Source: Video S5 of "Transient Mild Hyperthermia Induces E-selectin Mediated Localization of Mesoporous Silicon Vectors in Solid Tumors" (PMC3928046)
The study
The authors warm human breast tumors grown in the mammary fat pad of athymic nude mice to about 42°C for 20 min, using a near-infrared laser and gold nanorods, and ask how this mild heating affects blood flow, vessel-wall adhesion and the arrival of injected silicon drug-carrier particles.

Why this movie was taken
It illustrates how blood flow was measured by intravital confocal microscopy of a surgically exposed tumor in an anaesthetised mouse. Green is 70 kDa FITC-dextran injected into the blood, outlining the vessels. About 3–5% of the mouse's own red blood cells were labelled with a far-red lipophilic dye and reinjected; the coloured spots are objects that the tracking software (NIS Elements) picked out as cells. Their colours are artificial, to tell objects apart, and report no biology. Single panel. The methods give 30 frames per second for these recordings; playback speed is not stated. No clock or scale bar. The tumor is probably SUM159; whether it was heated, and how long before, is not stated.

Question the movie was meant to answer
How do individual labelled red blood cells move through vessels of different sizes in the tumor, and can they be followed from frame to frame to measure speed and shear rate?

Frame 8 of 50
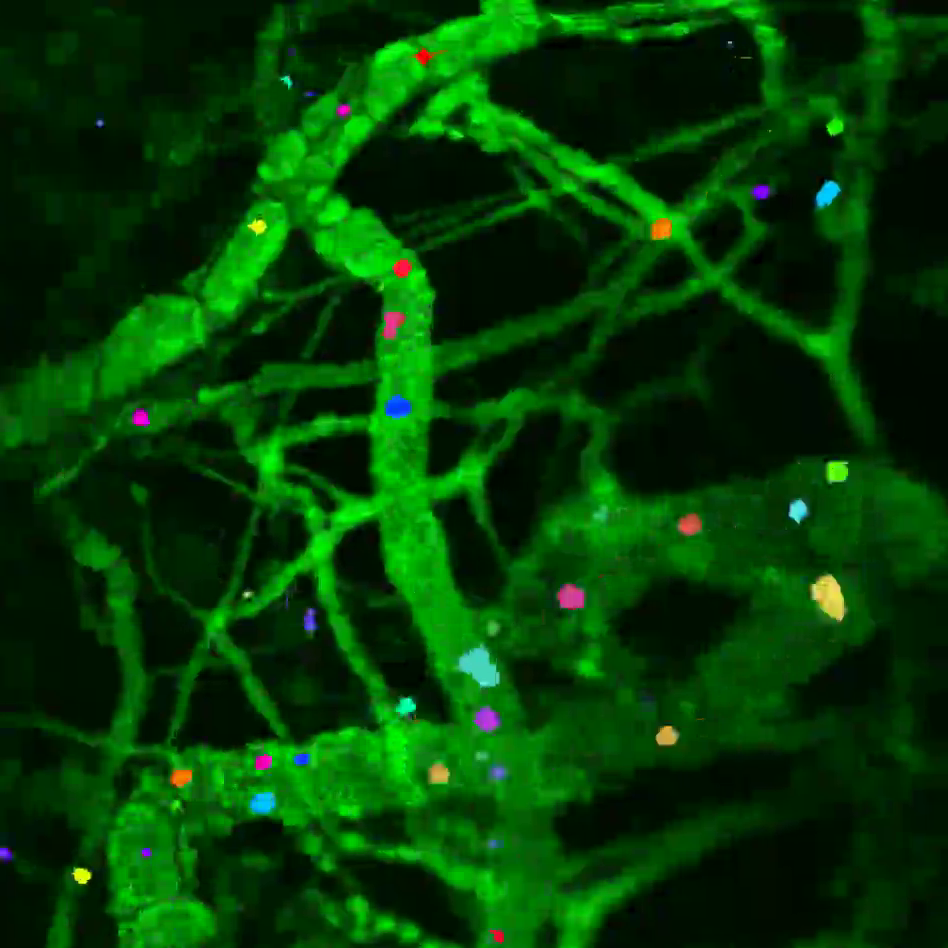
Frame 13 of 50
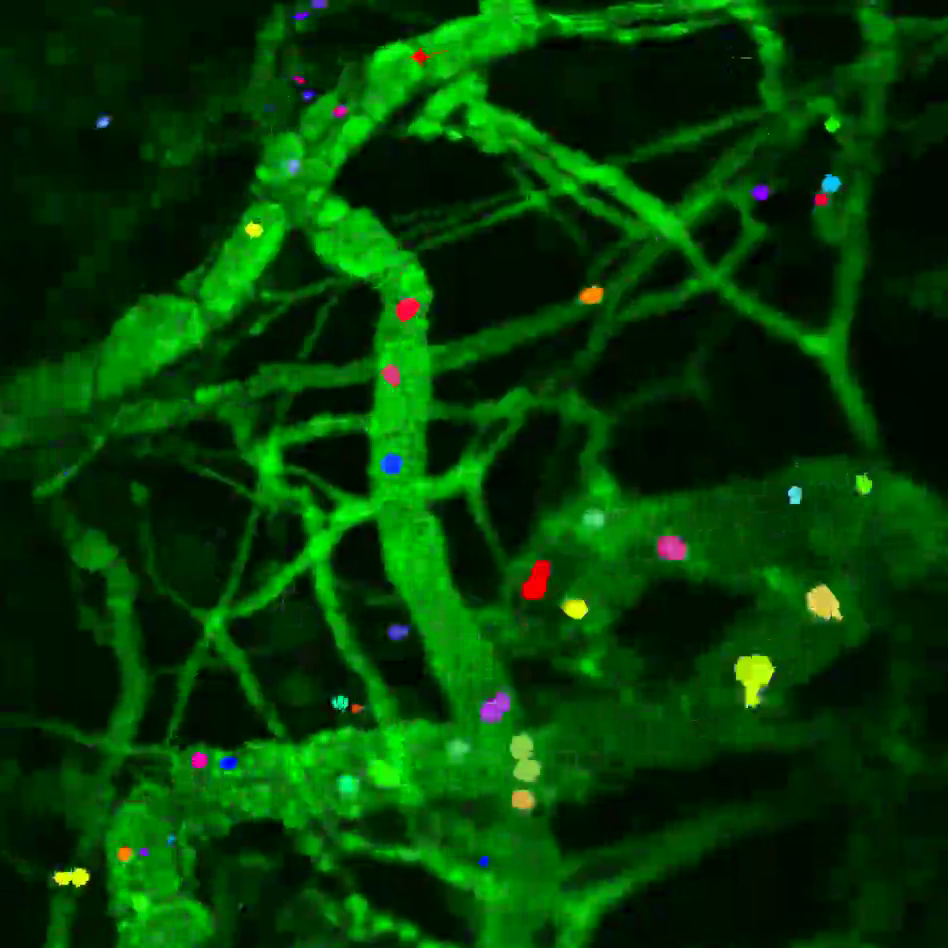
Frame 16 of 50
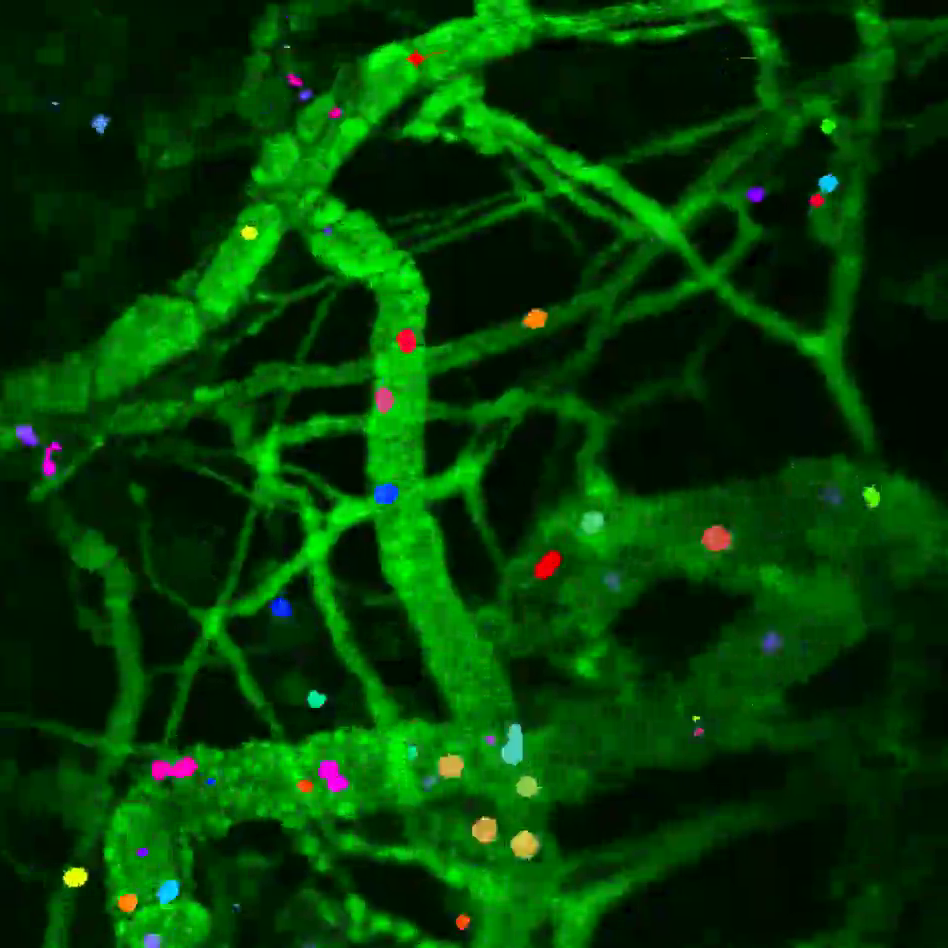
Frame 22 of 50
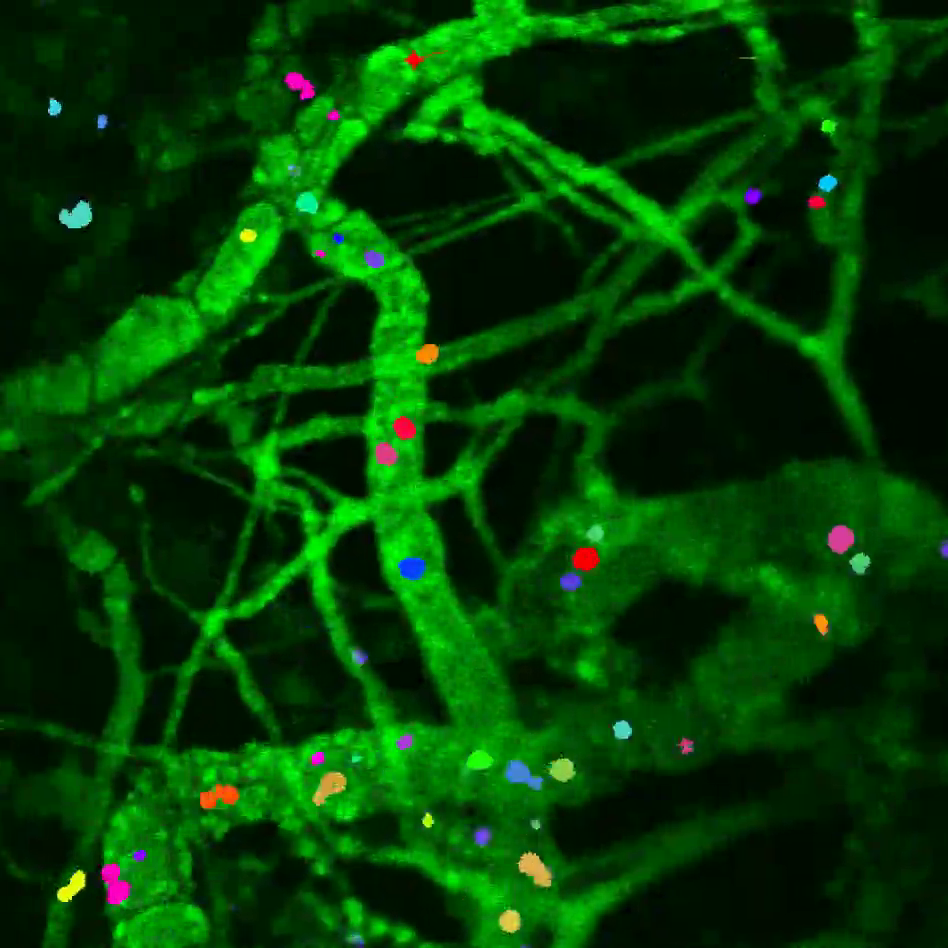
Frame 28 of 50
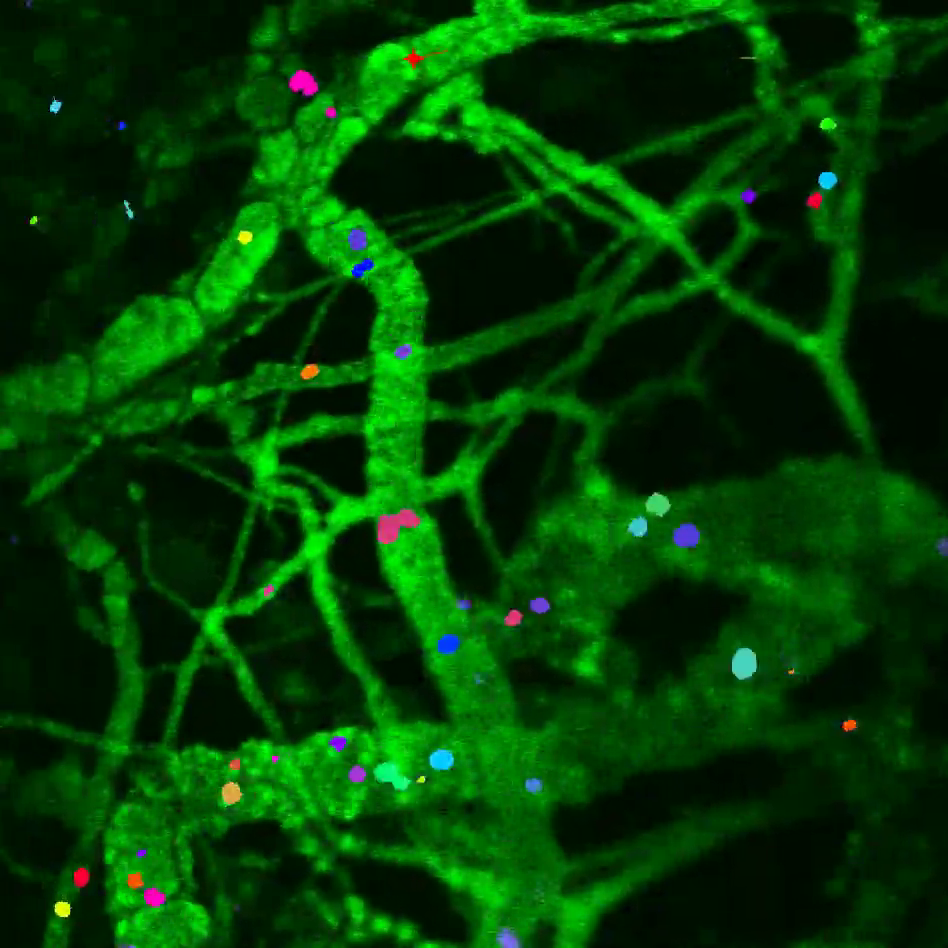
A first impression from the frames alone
A moving cell runs up to a fixed object, seems to stall there, then a cell leaves at a much slower pace. Seen: a fixed object holds its place here through the movie. In frames 8-12 a second object enters from the image edge and approaches it over a few steps. At frame 13 the two are a two-lobed blob, and in frames 15-19 only one object is resolved. From about frame 20 the blob stretches. By frame 23 it has split: one object stays put and the other creeps down and away until about frame 40, at roughly a quarter of the approach speed or less. Inference: a red cell may be squeezing past a partial plug, such as a held leukocyte, a stiff cell or a narrowing, so this would be one capillary stall and release caught in real time. The notes mention only motionless objects and do not follow this sequence. Weak point: the arriving and departing objects were not resolved during the merged frames, so their identity is inferred.

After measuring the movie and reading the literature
Blood cell slows on entering a wider vessel
In one passage, a labelled cell runs through a thin side capillary, slows about five-fold as it turns into a vessel about twice as wide, lingers a few frames beside a motionless object at the junction and leaves at a steady slow speed, most of which the wider vessel can account for without a plug.

One passage was seen, and its cause cannot be tested directly: no second cell completes the route, no junction without a fixed object was compared, and the raw signal is not available.

The sequence itself is real. A motionless labelled object stays at about (80,877), while a second enters from the left edge at frame 8, reaches it at frame 13, overlaps it, and is separately visible again from frame 23, moving down and away.

The averaged dextran image adds the piece that matters. The arriving cell does not travel along the vessel it leaves by; it comes through a separate thin capillary that joins the larger vessel beside the fixed object. This is a junction between a narrow tributary and a wider vessel.

The first reader could not follow the second cell while merged. A template fit follows it: two objects fit better than one in 8 of 8 merged frames, and the second runs continuously from the capillary mouth, round the corner and downstream. Identity of the arriving and departing cell is inferred, strongly.

Speed falls from about 16 to 3.3 px per unique frame. The vessels are about 12 and 23 px wide, so cross-section alone predicts about 4.7. The measured speed is about 30% lower; blur of the narrow vessel may explain the gap but this was not tested. The cell keeps its slow pace near the centre of an open lumen to about 60 px beyond the object, where a cell released from a tight spot should have sped up. Flow elsewhere did not fall at the time: 0 of 4 cells tracked across frame 13 slowed by more than 8%.

What geometry does not explain is a short dwell: about 1.1 px per step over four unique steps (frames 15-20), roughly 2.6 frames of extra delay. Slow flow at the corner, the wall or the fixed object could each cause it. No labelled object crossed the upper arm in 40 unique frames, but with only two objects seen in the tributary this says little.

The source paper uses the movie to illustrate tracking and reports pooled shear rates; the text passages, figures and supplements opened do not describe this event. Velocity differences at convergent capillary junctions were measured in brain, and lingering at bifurcations in skin arterioles. This is one ordinary example in a tumour. The plug-and-release reading is not supported, though a brief hold at the object is not excluded.

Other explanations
1. Squeezing past a partial plug, then release: about 12%. For: 1 of 1 passages shows a dwell within about 10 px of an immobile object, and the final speed is somewhat below the width prediction. Against: lumen about 22 px wide, object toward the far wall, no speed-up after release over about 60 px.
2. A different cell departs, or the fixed object is split in two: about 7%. Against: two objects fit 8 of 8 merged frames, and the fixed object keeps its place and area.
3. General slowing of flow after f13: about 2%. Against: 0 of 4 cells in other vessels slowed by more than 8%. A drop confined to this vessel is not excluded.
4. Segmentation or codec artefact: about 3%. Repeated frames lengthen the displayed pause, but slow motion remains in unique frames.
5. Tissue motion: rejected for f8-f30 (local drift below about 3 px).

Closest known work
PMC6750893 (nearest; opened in passages): red-cell velocities in all vessels of 70 mouse cortical capillary bifurcations; velocity differences larger at convergent than divergent junctions, and jams described at convergent junctions in its model. Same: cells of different speeds at a confluence. Differs: brain, line scans, no single-cell path beside a fixed object.
PMC13351919 (opened in passages): cells linger near the apex of diverging arteriolar bifurcations in hamster skin. Same: brief slowing at a junction. Differs: diverging, many cells, not tumour.
PMC8962364 (opened in passages): capillary stalls in mouse brain, seen as sudden loss of OCT signal in a segment and tied to leukocyte adhesion. Differs: whole-segment stalls.
PMC4735796 (title and abstract opening only): simulated cells through diverging and converging junctions.
Left as new: only this one tumour example with an immobile object at the junction; no new principle.

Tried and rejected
Drift as the cause of the pause. Loss of the second object while merged (single-object fit 2.5-4.5 times worse). Repeated frames as the whole pause. General slowing with time (0 of 4). A disc fit agreed with the template fit to about 1 px. Repeat in Video S4: too dense to track. The a check tracks are automatic nearest-neighbour tracks of coloured overlays; only the segments before and after f13 are used.

